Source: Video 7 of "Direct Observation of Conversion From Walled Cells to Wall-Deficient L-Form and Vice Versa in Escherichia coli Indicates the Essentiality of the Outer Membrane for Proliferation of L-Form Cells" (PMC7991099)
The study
The authors grow E. coli in a microfluidic device in which cells are trapped under a ceiling of set height, block cell wall synthesis with antibiotics in hypertonic medium (sucrose, high Mg2+) under N2 to obtain wall-deficient L-form cells, and test what the outer membrane does in these cells.

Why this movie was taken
It tests an outer membrane-targeting drug. Cells (wild-type BW25113 is the paper's standard strain) are under a 0.7 µm ceiling with penicillin G (PenG), which inhibits peptidoglycan cross-linking, from time 0. Polymyxin B, which displaces Mg2+ bound to lipopolysaccharide, is added 5 h after PenG; the label in the frame changes from −Polymyxin B to +Polymyxin B. Single panel, phase contrast, no fluorescent marker. One frame every 10 min; printed clock in hour:min, 00:00 to 10:00. Scale bar 5 µm (from the figure legend). The paper describes dark square-like structures in this device as braces of the plate, not cells.

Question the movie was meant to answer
What do PenG-treated cells look like before and after polymyxin B is added, and does the drug change their shape, growth or integrity?

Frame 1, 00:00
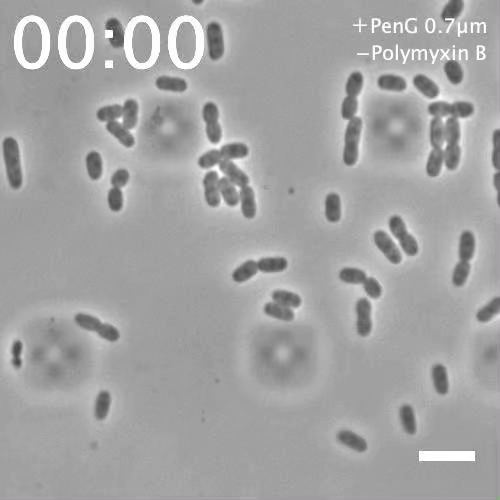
These E. coli still have their complete envelope: an inner membrane, a thin peptidoglycan mesh, and an outer membrane whose outer leaflet is lipopolysaccharide (LPS) bridged by Mg2+. The mesh bears turgor and maintains the rod. During growth, synthases and hydrolases insert new strands along the sides, and the division machinery builds the septum. PenG acylates the transpeptidases that cross-link those strands, so growing cells should progressively lose a load-bearing wall, while the sucrose medium lowers turgor so that they need not burst. The outer membrane may then have to carry more of the mechanical load, and polymyxin B, by displacing Mg2+ from LPS, will test that at 5 h.

At time 0 the wall still sets cell shape. Nearly all cells are straight, round-ended rods of even width, mostly about 2.5–3 µm long, and uniformly phase-dark, so their cytoplasm is dense and retained. Many are constricted at midcell or lie end to end as pairs and short chains, which indicates that the population was growing and dividing until now. This matters because penicillin harms cells that are actively building wall. The 0.7 µm ceiling probably flattens them slightly, keeping them in one layer. One small, shrunken, pinched body beside a brace may be an unhealthy cell.

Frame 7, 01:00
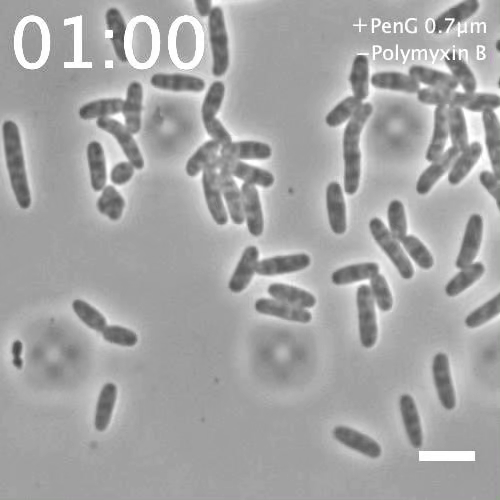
The cells keep growing but make almost no new divisions, so PenG is probably blocking septum building before it stops elongation. Isolated rods lengthen steadily, from about 2.6 to 4.6 µm in one case and 4.7 to 8 µm in another, while widening only slightly, so existing wall still guides shape. Pairs already constricted at time 0 hinge at their junctions, suggesting their septa were nearly finished, but the lengthening rods show no clear new constriction. Pale and dark bands along many of them may be separated nucleoids, meaning chromosomes still replicate and segregate without septation.

One short cell from a formerly constricted pair is first to lose its rod form: it stays a plump oval until 00:50, then is lobed at 01:00. It remains phase-dark, so it has deformed without lysing, probably where its wall gave way; its sister has rounded but grown little. The shrunken body beside the brace has not grown, which supports it being inactive or dead.

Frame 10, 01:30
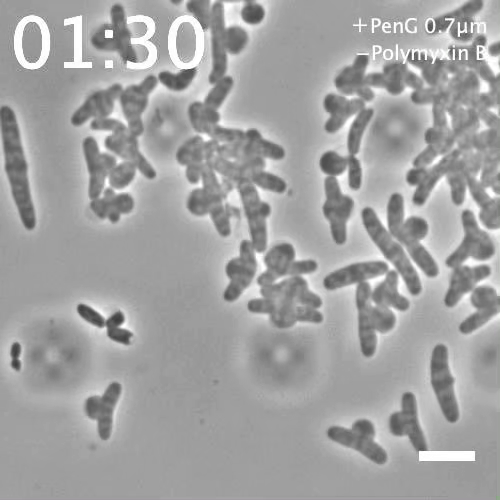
The cells' walls are failing locally while growth continues: in about 30 minutes most rods put out a rounded bulge, often near midcell, while both arms keep their rod shape. Old peptidoglycan therefore probably still sheathes the arms, and turgor pushes cytoplasm and membrane through a gap. In other E. coli work, β-lactam bulges favour division sites, where hydrolases cut while cross-linking is blocked; that is the likely cause here. Bulges start as small bumps around 01:10–01:20 and mostly enlarge by 01:30 without paling, so these cells keep their contents. Phase contrast cannot show which membranes enclose them.

Timing varies: the longest isolated rod reaches about 11 µm with only a slight midcell swelling. One curved rod narrows and pinches as its attached sphere grows, suggesting cytoplasm is moving out of the old sheath. Some cells fail, in two ways. One rod in the central crowd, still intact at 01:10, is a pale, granular remnant by 01:20: the first clear lysis, with its contents lost. The hinged pair instead blebs at its junction, then shrinks and darkens, probably through loss of turgor and water, and now resembles the inactive body beside the nearby brace.

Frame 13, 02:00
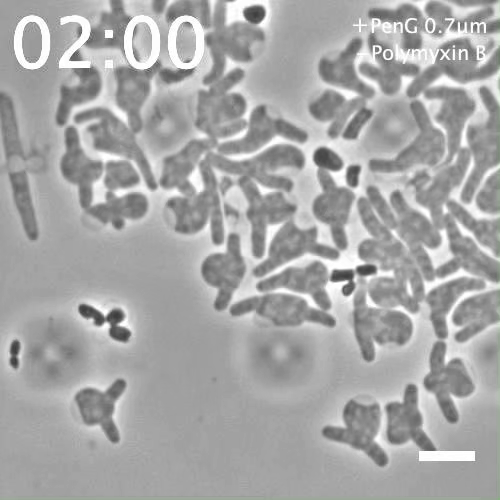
The cells are now moving most of their growth into the wall-deficient bulges. A rod with only a slight swelling at 01:30 bulges by 01:40 and has a body several micrometres across by 02:00, while its arms stay narrow, which supports residual peptidoglycan sheathing them. Crowded cells that overlapped now lie mostly side by side, with bulges broadened and probably flattened by the ceiling.

Several bulges now show pale crescents between dense cytoplasm and a thin outer contour. This is probably expanded periplasm, with the outer membrane lifted off the inner membrane, so the unlabelled image hints at a two-membrane boundary without identifying either membrane.

Cells again fail in two ways. The longest rod stays dark until 01:50, then suddenly pales around a clear midcell gap with a faint bleb beside it: it has lysed, leaving a rod-shaped ghost. A rod in the right-hand crowd turns pale and streaky by 01:40 and is grainy debris at 02:00, so it has lysed too. By contrast, another rod blebs and darkens at 01:40, then collapses into dense fragments by 01:50; the earlier pinched rod's sphere also shrinks and darkens, so its bulge did not grow on.

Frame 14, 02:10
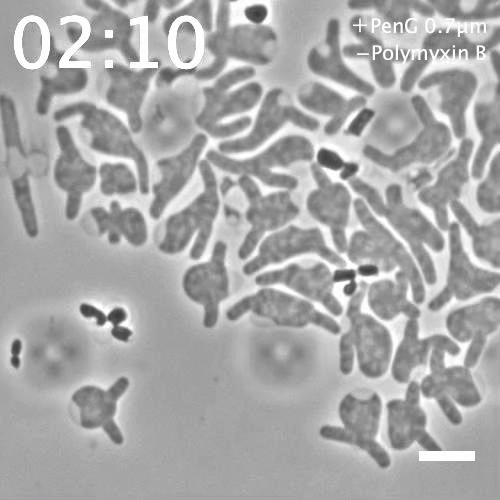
The wall-deficient bodies keep growing and their shape now depends partly on their surroundings. Within the crowd, bulges slide, realign and mould against neighbours, and one body curves around a brace, as expected of soft membrane-bounded cytoplasm. Growth of the packed cells probably drives the spreading: a bulged cell at the colony's edge moves outward by roughly 2 µm, while the well-separated bulged cells barely move. The arms stay narrow, so residual wall still sheathes them.

The pale crescents persist in the isolated cells, and one grows clearer with a thin outer rim, which supports outer membrane lifted from the cytoplasm. They shift or shrink in some crowded cells, so this space is probably changeable. One lobed cell instead contracts slightly and becomes more knobbly inside a pale envelope, perhaps losing turgor while its outer membrane remains.

I see no clear new lysis. The ghost keeps its rod-like halves, with a wider central gap and more distinct bleb, whereas the collapsed dark bodies do not grow and one is merely displaced against another.

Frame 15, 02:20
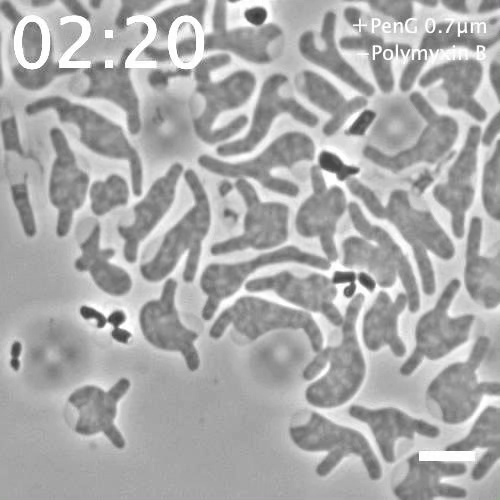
The growing wall-deficient cells are spreading the colony faster, and their soft bodies deform as they go. Bulged cells at the lower edge move outward by roughly 4–5 µm in ten minutes and several rotate, while the isolated bulged cell stays put; this favours pushing by packed, growing neighbours over general flow, though local flow could contribute. One large bulge stretches and bends into a hook, while its arms stay narrow and rod-like, probably still sheathed by old peptidoglycan.

The pale crescents become clearer in several cells, including the displaced edge cell and the isolated one. Their cytoplasmic border curves inward between pointed corners, while the faint outer contour stays rounded. That fits an inner membrane drawn away from the outer membrane but still held at the crescent's edges. The lobed cell has moved and reshaped into a dense oval with knobs and a distinct pale vesicle, so its outer membrane probably persists.

The lysed ghost continues to empty: its midcell bleb fades and its remaining dense contents shorten within the two halves.

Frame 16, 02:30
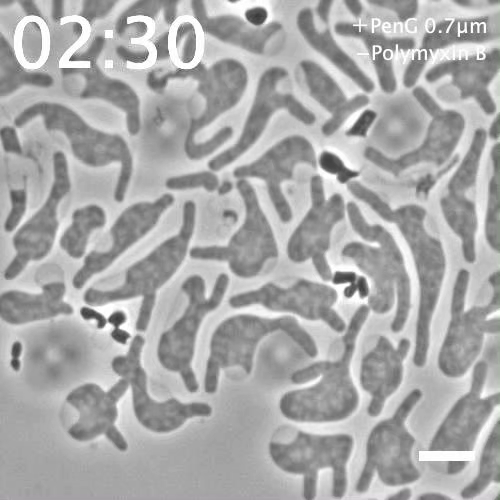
The packed, growing cells keep spreading the colony, and the wall-deficient bodies yield as they are moved. Cells on different sides move outward in different directions, several by roughly 5 µm or more, and an edge cell now touches the isolated cell. That cell and the collapsed bodies nearby barely move, which again favours pushing over bulk flow, although the collapsed bodies may simply be stuck.

One bulge that was broad with two distinct arms is now a long, tapering strip between its neighbours, and another curves further around a brace. Such reshaping within ten minutes suggests little load-bearing wall remains in the bulges, whereas most arms keep their rod width. A rod-like piece now lies apart where a bulged cell previously had an arm; it may have pinched off, but crowding makes its origin uncertain.

Pale periplasmic pockets persist, and one displaced crowded cell now shows a clear one, so outer membrane separation probably continues. I see no clear new lysis.

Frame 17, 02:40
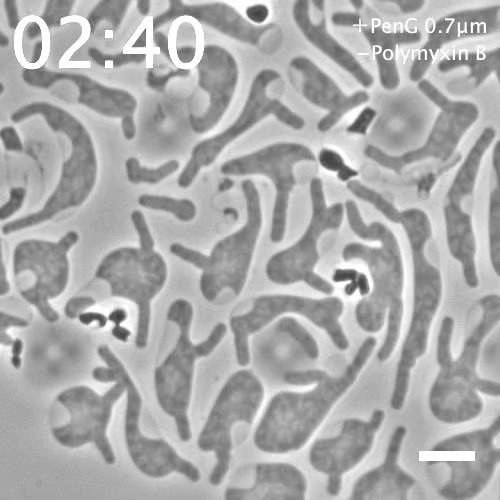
The wall-deficient cells can now shed parts of themselves. The cell curved around the central brace slides several micrometres away but leaves its arm behind on the brace as a separate dark rod. The hooked cell higher in the crowd loses its hook, and a bent rod-like piece now lies nearby. Movement probably stretched the soft connection between body and arm until the membranes pinched and resealed. Both products stay dense, so this looks like mechanical scission rather than lysis, and it needs no septum. This strengthens the earlier suspicion that a rod had pinched off.

As the colony spreads and space opens, one body that had been squeezed into an elongated shape rounds up between its still-narrow arms, as membrane tension would favour where little wall resists it.

Pale periplasmic pockets persist and several enlarge. In one cell a thin outer contour bridges a deep hollow in the cytoplasm, consistent with outer membrane spanning a retracted inner membrane. I see no clear new lysis.

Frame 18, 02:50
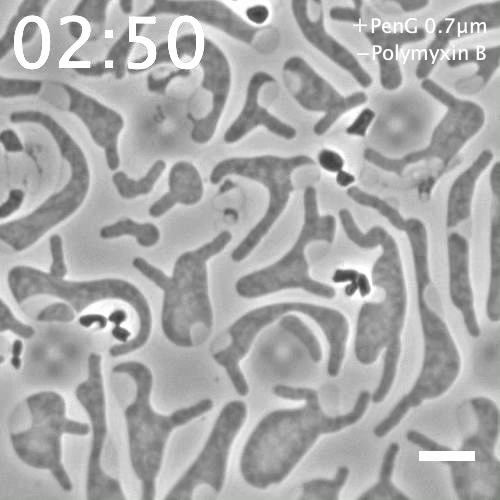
The wall-deficient cells are now dividing by being pulled apart. One body, stretched into a strand with its dense cytoplasm thinned in the middle, separates into a Y-shaped cell and a daughter that rounds into a smooth oval beside its old arm. Both stay dense, so the membranes probably resealed without a septum, and the rapid rounding suggests tension relaxing where little wall remains.

A second route may be starting. In at least two cells, a pale pocket that only indented the cytoplasm now spans it, leaving two dense parts with a faint contour between them. The inner membrane has probably closed around each half while the outer membrane still links them, although a thin cytoplasmic bridge could go unseen.

The colony still spreads in several directions. A round cell beside the collapsed bodies is apparently drawn out into a curved tube around them, while they stay fixed, probably stuck, and act as an obstacle. I see no clear new lysis.

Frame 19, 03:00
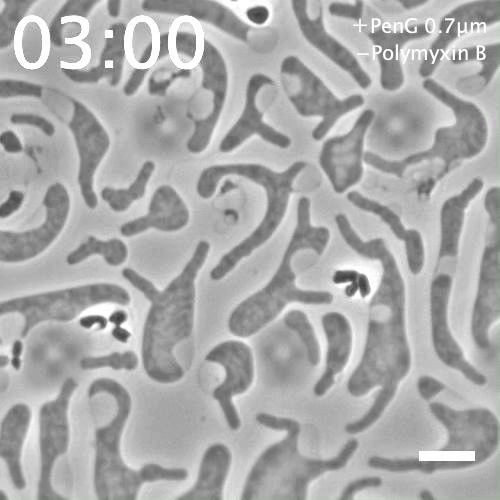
The spreading colony is now splitting wall-deficient cells wherever something holds them back. In these ten minutes at least four cells divide. The arch over the central brace parts into a hooked cell and an oval daughter, one on either side. The tube drawn around the stuck collapsed bodies retracts, leaving its old arm behind. A large C-shaped cell and a long strand also break. The products stay dense, so soft inner membranes probably pinch and reseal without a septum.

The second route gains support. Two earlier paired bodies move with a pale link still between them, and the broken strand's lower body carries a small dense fragment on a similar faint link. The outer membrane probably tethers cytoplasms that have already separated.

Beside the upper-right brace, shrunken dark pieces are replaced by one larger, paler, angular cell spanning the same place, its tip lying where the dark rod piece was. Those pieces came from a single pinched rod and its bulge, so the simplest reading is that one condensed cell has taken up water again, still within a shared envelope. Collapse therefore need not mean death, although an unseen exchange is possible.

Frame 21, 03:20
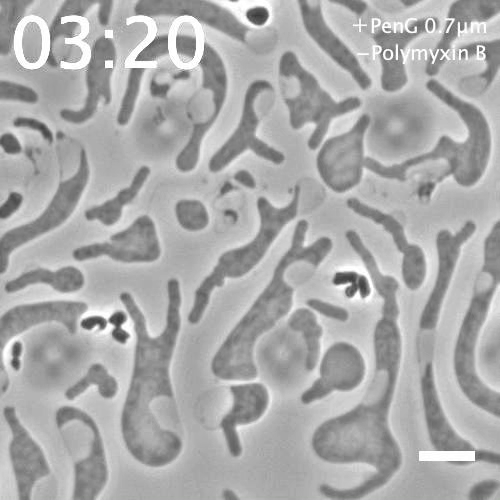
The wall-deficient cells are now completing both kinds of division. Where the hooked cell was caught on the debris of the rod that lysed in the central crowd, its body slides away and leaves a small daughter, which rounds up, and a fragment. The large lobed cell sheds an arm as a dense rod. These again look like mechanical scission.

In the second route, one pale link near the left edge breaks by 03:10: the rod separates, while its partner keeps the pale pocket as a cap. The outer membrane has probably torn or pinched and resealed there, finishing a separation the inner membrane had already made. Another link roughly doubles in length without breaking, supporting a pliable outer membrane tether. Several pockets enlarge, so periplasm is probably still expanding.

Daughters beside the braces round up. The formerly angular cell is now a smooth teardrop that stays intact for these twenty minutes, which supports it having regained water and turgor. One small curved rod turns thin and very dark at 03:20, probably losing water and turgor.

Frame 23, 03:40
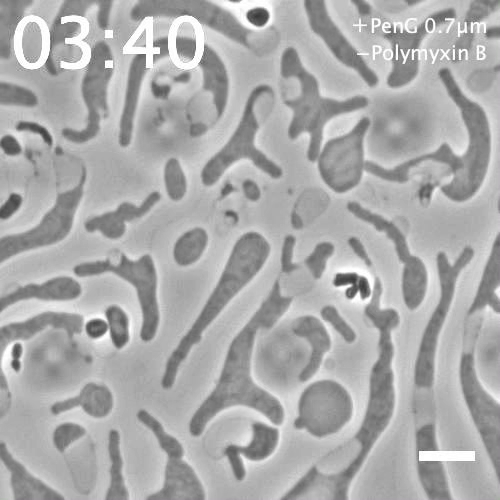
The outer membrane is now linking cytoplasms that the inner membrane has separated. In the long cell at the central brace, the pale pocket becomes a shared compartment, with two dense arm pieces and the main body at its rim by 03:40. A new link spans the cell at the right edge. Near the lower left, a pocket cuts a cell in two by 03:30, and ten minutes later one part keeps the pale sac while the other has gone. The lobed cell is drawn to a thin strand by its stationary vesicle, then breaks free and retracts into a smooth club, leaving a dense cap in the vesicle.

The arch around the upper-left brace sheds a teardrop by 03:30, which becomes an oval. A round cell grows from about 4 to 4.7 µm while its arm shrinks to a nub, so its residual sheath probably yielded or emptied.

The collapsed bodies beside the lower-left brace swell in place into a sphere and an oval between 03:30 and 03:40. They have probably taken up water, the second such case, so collapse here can be reversible, although regrowth is unproven.

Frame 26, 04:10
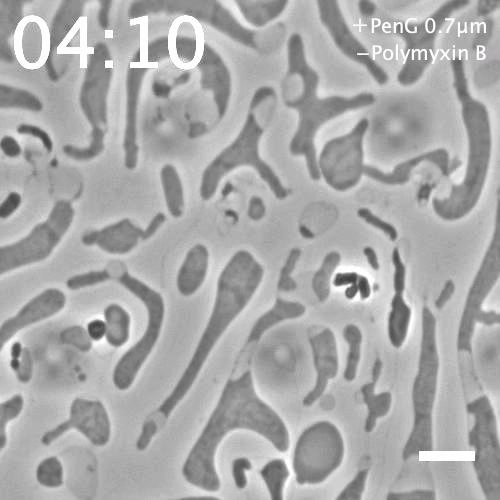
The cells keep partitioning their cytoplasm within a more continuous outer membrane. In the long cell at the central brace, a small pale bleb appears at its flank by 03:50, then spans the cell and widens by 04:10, probably a second inner-membrane separation. The same sequence cuts off the smooth club's narrow tail, while a shoulder pocket in the cell to its left now separates a rod-like arm from the body.

Mechanical scission also continues: the V-armed cell sheds one arm by 03:50, and a long strand on the right breaks by 04:00, leaving a small lobed daughter.

Survival diverges. One beaded cell on the right narrows and darkens by 03:50, shrinks further, then leaves its upper piece separate, probably after losing water and turgor. By contrast, the previously collapsed oval at lower left keeps enlarging and paling, so rehydration there looks more likely, though phase contrast cannot establish renewed growth. All this precedes polymyxin B.

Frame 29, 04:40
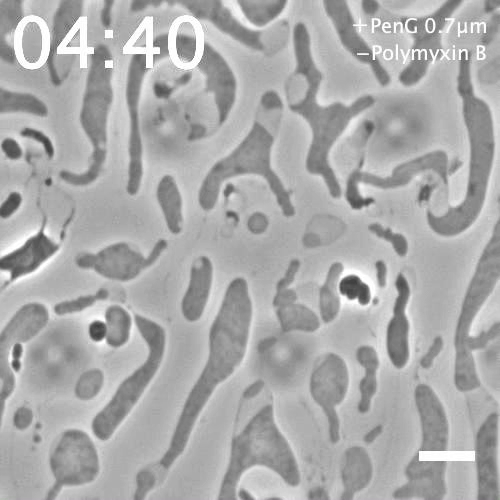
The wall-deficient population is both multiplying and losing members before any polymyxin B arrives. Failure is abrupt: between 04:10 and 04:20, the pocket-capped cell at the left edge becomes angular and dark, with threads running to its pale sac, while the teardrop beside the upper-right brace shrinks to dark remnants. They probably lost turgor and water, perhaps after membrane leakage; the threads may be membrane tethers. The large round cell near the lower edge, smooth at 04:20, lyses by 04:30, leaving only a pale, grainy ghost, so its contents were lost.

Inner-membrane separation finishes in the Y-shaped cell, whose pocket now isolates a dense cap. The linked pair at lower left comes apart by 04:40: the sac stays with the small beaded rod and the partner retracts with a pointed tip. The stretched cell at the central brace also breaks, and its upper part becomes a rounded daughter.

The lobed daughter on the right sheds a rod and rounds up. The darkened beaded cell nearby becomes fuller and paler, and the dense fragments above the central brace, left by one rod, fill out into a single lobed dark body by 04:30. Both suggest that water loss can be partly reversible.

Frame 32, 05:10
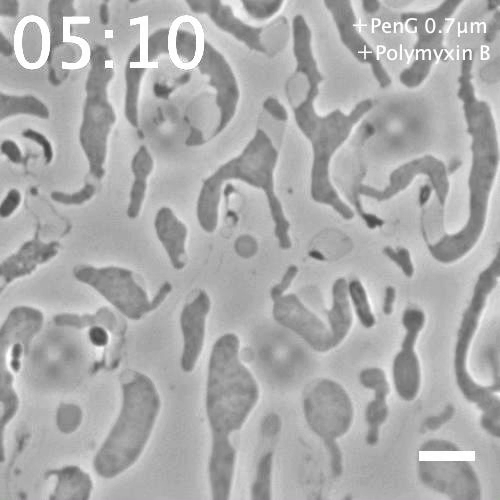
The growing cells have barely responded to polymyxin B in this first labelled frame. Most keep dense cytoplasm, and the pale pockets persist, so the outer membrane has not yet been broadly stripped away. Drug exchange under the ceiling may lag, and displacing LPS-bound Mg2+ need not immediately breach the inner membrane.

Several arms and flanks look more knobbly at 05:10, but some roughening and shrinkage are already visible at 05:00, still labelled drug-free, so it cannot be credited to polymyxin B. Before the label changes, the arch's long arm pinches off, the bent cell becomes a plump curve with a pale cap, and the dense cap in the isolated vesicle shrinks and darkens while its sac survives.

Condensed bodies go both ways. The lobed dark body above the central brace becomes a dense rod with a paler core by 05:00, so its water loss is still reversing, whereas the swollen oval at lower left collapses by 04:50, so its rehydration did not last. The dark, angular left-edge cell becomes pale and grainy by 05:10, probably through loss of contents after leakage began earlier.

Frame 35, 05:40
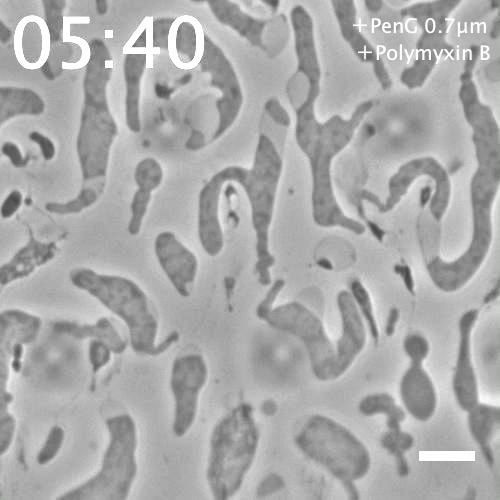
Most wall-deficient cells are still growing after roughly half an hour of polymyxin B. The two-lobed cell's body widens from about 2.3 to 3 µm while its neck shortens, and the round tailed cell also enlarges. The pale pockets and the isolated sac persist, so the outer membrane is probably perturbed at most, not stripped off. Knobbly flanks become smoother in several cells, which weakens any reading of that roughness as lasting drug damage.

Failures are still scattered. A large cell near the lower edge becomes mottled, then abruptly turns grainy and narrower between 05:30 and 05:40, probably as its membranes leak. Two small round bodies shrink, one to dark remnants, and a dense rod narrows to a spindle, probably through water loss. Similar collapses preceded the drug, so polymyxin B is only a possible cause.

Scission continues too: the long cell around the lower-right brace separates from its upper strand by 05:40, leaving a rounded, tapered end.

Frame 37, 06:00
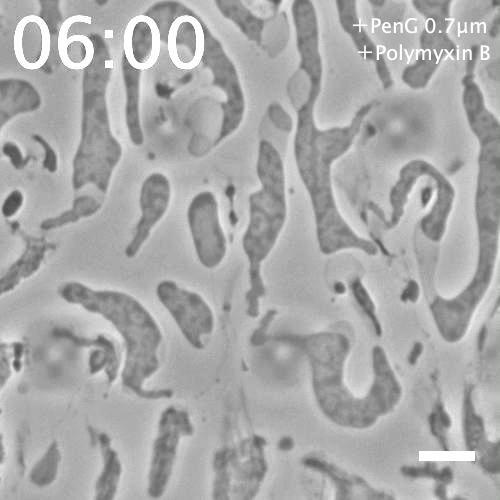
The wall-deficient cells are now failing in numbers, which makes a polymyxin B effect more likely than at 05:40. Growth gave no protection: the two-lobed cell that had just been enlarging shrinks by 05:50 to a dark, angular remnant trailing threads, as does its neighbour beside the brace. By 06:00 the club-shaped cell, the capped cell at lower left and the large oval have become rough and narrow or grainy. They probably lost turgor and contents as their membranes leaked, so damage may now extend beyond the outer membrane. One small condensed body at lower left does the opposite, swelling by about 40% and paling into a smooth teardrop between 05:50 and 06:00, probably by taking up water. The failures cluster in the lower part of the field, perhaps because drug reaches it first.

Elsewhere the cells stay dense, though several look more mottled. The cell draped over the central debris divides by 06:00, and its daughter rounds into a smooth oval; the tailed cell takes its neck into a fuller body. The long pale link on the right persists, so its outer membrane is still continuous, but the isolated sac and the U-shaped cell's pocket become smaller and fainter, possibly an early sign of outer membrane weakening.

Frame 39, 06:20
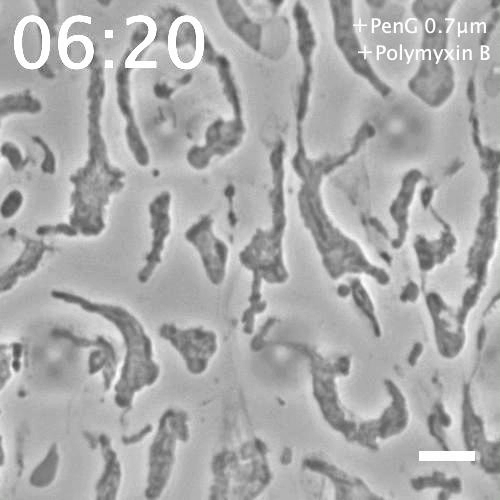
Polymyxin B is probably now breaching both membranes, because collapse sweeps through almost the whole wall-deficient population in twenty minutes. The outer membrane seems to go first. The clearest case is the upper-left cell: by 06:10 its pale periplasmic pocket has gone and its smooth body bulges, then at 06:20 it is shrunken and rough. The branched cell at the upper-right brace also loses its pocket while its main body stays smooth, although one arm has already collapsed. The long pale link on the right and the isolated sac vanish by 06:10, so the fading seen at 06:00 was a real early sign. In walled E. coli, polymyxin B likewise disrupts the outer membrane before reaching and permeabilizing the inner one (PMC12578643).

The upper-left and central beaded cells bulge before collapsing, perhaps because a restraining outer membrane has failed. Most collapsed cells stay dark, which suggests water loss and condensed cytoplasm more than complete emptying.

Failure spreads upward: the U-shaped, tailed and hooked cells collapse by 06:10, the upper arch by 06:20. Cells at the top remain smooth, one still with its pocket and another enlarging, as does the small teardrop at lower left. Collapse moves at roughly 1 µm per minute, far slower than free diffusion of a small peptide, so a drug front would need slow delivery or capture by LPS; local differences in susceptibility could also contribute.

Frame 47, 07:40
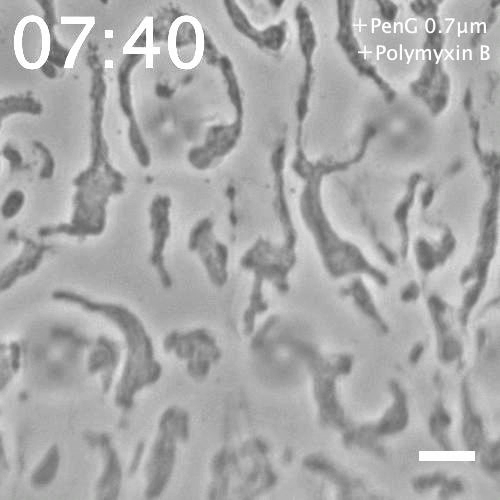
Polymyxin B has now taken the last growing cells, and the population appears to have stopped living rather than adapted. The lobed cell at the top, still enlarging at 06:20, is shrunken and angular by 06:30. Its pocketed neighbour fails in two steps: by 06:30 the pocket has gone and smooth, paler cytoplasm fills its place, and by 06:40 the body has condensed to a narrow arm with a dark knob. This repeats the order seen further down, as if the outer membrane fails, the cytoplasm swells into the former periplasm, and the inner membrane then leaks. The tapering cell between them becomes thin and beaded by 06:30. Their late failure fits an upward-moving front, and again growth gave no protection.

After that, I see no growth, division or rounding, and most bodies hold their collapsed outlines; the field, which had been changing continuously, almost stops moving. Soft, tension-driven membranes would relax, so the cytoplasm has probably condensed after the inner membrane became leaky and lost its ion gradients. Some connecting threads fade, and the bend of the U-shaped cell pales. Outlines look smoother and contrast drops partly because focus drifts, so this is not recovery. The small lower-left teardrop stays smooth but does not grow.

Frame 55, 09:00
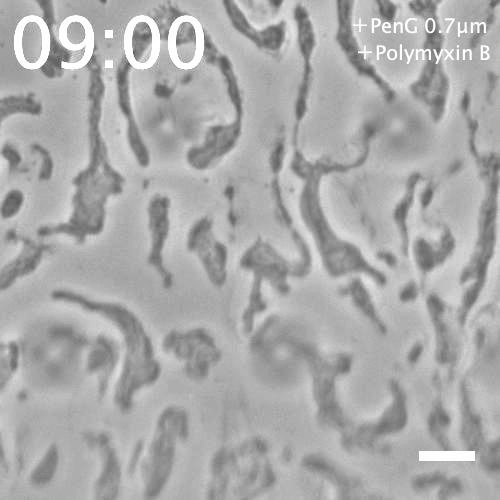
The population stays arrested: over 80 minutes I see no growth, division, rounding or new periplasmic pockets, whereas before the drug these cells reshaped or divided within ten. Nearly every body keeps its collapsed outline, and the smooth teardrop at lower left still does not grow. This makes recovery or a resistant subpopulation unlikely here, although phase contrast cannot prove death.

The remains change only slowly. The long arm of the central beaded cell gradually bows sideways by roughly 1–2 µm while its upper part thins to a strand below a dense knob. A slender fragment beside the branched cell shortens to a small knob, and the branched cell's side arm thins. The lower end of the collapsed J-shaped cell on the right fades, so some contents may still be escaping. These look like passive slackening, breakage or slow loss of material, probably helped by gentle flow, rather than active movement. Most bodies remain phase-dark, so much macromolecular content is probably still held in a condensed mass, even if the membranes have become leaky to ions and small molecules.

